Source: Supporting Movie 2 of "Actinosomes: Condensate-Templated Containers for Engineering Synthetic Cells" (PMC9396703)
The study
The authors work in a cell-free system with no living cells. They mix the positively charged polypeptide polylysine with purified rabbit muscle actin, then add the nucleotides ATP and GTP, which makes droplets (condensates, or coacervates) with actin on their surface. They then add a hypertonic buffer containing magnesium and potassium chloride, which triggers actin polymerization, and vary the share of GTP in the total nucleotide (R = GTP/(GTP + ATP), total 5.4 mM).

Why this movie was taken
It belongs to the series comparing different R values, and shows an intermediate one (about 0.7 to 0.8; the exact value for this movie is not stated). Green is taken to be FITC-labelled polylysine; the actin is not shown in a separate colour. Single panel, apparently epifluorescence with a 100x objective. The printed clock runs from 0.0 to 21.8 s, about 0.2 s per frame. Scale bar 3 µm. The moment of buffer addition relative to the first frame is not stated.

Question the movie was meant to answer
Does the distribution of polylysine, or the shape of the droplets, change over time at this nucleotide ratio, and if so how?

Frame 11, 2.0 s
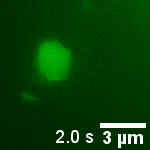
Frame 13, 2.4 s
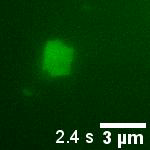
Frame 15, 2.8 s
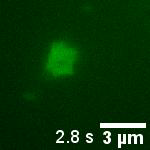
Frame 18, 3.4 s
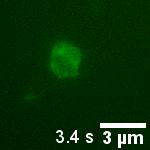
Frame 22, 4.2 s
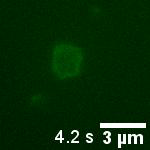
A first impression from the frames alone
The core opens off-centre and the last dense polylysine clings to the far end. Seen: a faint poor patch at 2.8 s becomes a clear off-centre poor region at 3.4 s, beside a bright band and a bright far end. By 3.6 s only a residual bright patch remains against that end, and by 4.2 s the centre is evenly poor. Inference: this looks more like one dilute vacuole nucleating and growing, pushing or dissolving the remaining dense phase against the margin, than even fading or a symmetric front moving inward. Uneven thickness, or faster salt entry on one side, could also set the position. The opening takes about a second, so most of it falls within a few frames.

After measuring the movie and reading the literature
A droplet dims unevenly as it hollows out
In the one droplet filmed turning into a hollow shell, the polylysine signal fell first in the lower and left part and about 0.3 seconds later in the upper and right part, though whether a growing cavity or a fold in the coat causes this is untested.

What is missing first. Only one droplet in one movie hollows on film; none of the four other movies contains such an event. There is no actin channel, section or dilute-phase dye, so a cavity cannot be told from a fold by direct view. My own fold test did not clear the reading: across the bright diagonal band, the region beyond it is as dim as the matched near rim at 3.2-3.4 s.

What is seen. The droplet (R = 0.7 by its legend) does not empty evenly. Of 12 angular sectors, five on the left and lower side reach half loss at frames 17.3-17.7, six on the upper and right side at 18.8-19.2, and one lies between, a delay of about 0.3 s. Near and far halves lose 24 and 8 units over the same two steps. A closed dark spot lies below the centre at 2.8-3.0 s, 6% then 10% deep; only the second clearly exceeds what other movies give, and it is not tracked as a closed spot into the next frame. The last bright material is a band, then an arc, in a region that was often brightest beforehand.

Even fading and even erosion do not fit the unequal losses. Bleaching and defocus fit poorly, since the signal settles on a plateau. One-sided dissolution is the best reading, at about even odds; a fold or uneven thickness may add to it or explain the band. A single nucleated vacuole is possible, about one in four, and it did not start the loss: 30% of the signal had gone earlier.

'Pushing' is not supported. No far region gains signal, the rim dims, and 57% of the signal goes in 1.4 s. The outline is smallest when the spot appears and then regains 13-18% by two adaptive measures, though not by fixed thresholds. Water entry is only an inference.

The paper describes rapid loss from the lumen, outward flow and colocalisation at the wall. Figure 2a skips from full to hollow between 35 and 40 s, and Supplementary Figure 7 shows one time only. The nearest opened paper already shows coacervates dissolving through internal vacuoles, and polylysine droplets form them in electric fields. What remains new is the sub-second order of emptying in one actin-coated droplet.

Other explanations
1. Fold or ridge of the crumpled coat making the band (about 0.25). For: a check above; outline concave at frames 14-18, rounder (solidity 0.92 to 0.97) when the band vanishes; Figure 2a R=0.8 at 0 s shows bands across a droplet. Against: the band exceeds near-mid by about 25, later face-on shell is only 20-25, and a 12-sector delay remains, including the top sectors; on the vertical axis the far edge exceeds the near rim by 12-19 at frames 17-19. Not excluded.
2. Thickness or density differences with otherwise even dissolution (about 0.2). For: the upper-left maximum was there from frame 5 in most frames. Against: even fading needs equal fractions, even erosion equal amounts; 24 vs 8 lost fits neither. It can still set where the residue stays.
3. Salt arriving from one side: a possible cause of position, untested; buffer direction is unknown. The small neighbour on that side shrinks earlier, but it is also smaller.
4. Focus, tumbling, bleaching (about 0.05). Edge sharpness rises and signal plateaus; the sharpness measure is divided by mean level, so it is partly affected by hollowing itself. Slow tumbling is not excluded.

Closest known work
Nearest: PMC10582082 (opened): fuel-starved peptide/polyanion coacervates dissolve through one or more internal vacuoles, which it calls an already shown dissolution pathway. Same: hollowing during dissolution. Differs: no actin coat or salt shock, minutes. 
PMC4756681 (opened): polylysine/DNA droplets in an electric field, vacuoles at random sites swell the droplet and are expelled; raised salt suppresses them. 
PMC10275875 (opened): enzyme-digested DNA droplets; vacuoles swell the droplet. 
PMC6941959 (opened): polymer/ATP coacervates turned into coated vesicles with an expanded aqueous lumen. 
PMC10870063 (opened): protein coacervate to vesicle by a shell-forming protein. 
PMC9396703: source, opened. 
Left as new: only the sub-second order of emptying in one actin-coated droplet.

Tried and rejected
Claim that the whole far half lags, not only a band: failed on the -45 deg axis, held on the vertical axis; narrowed. Bimodality of core pixels: favoured at frames 17-20 but weakly also at 10, 12 and 16, not decisive. Fixed-threshold area: no rebound. Relative dipole: also high in late ring frames. Small neighbour as second event: too small to resolve. R=0 dark spot as repeat: rejected, no hollowing; could be an excluded particle. Clipping, bleaching, drift and focus checked.

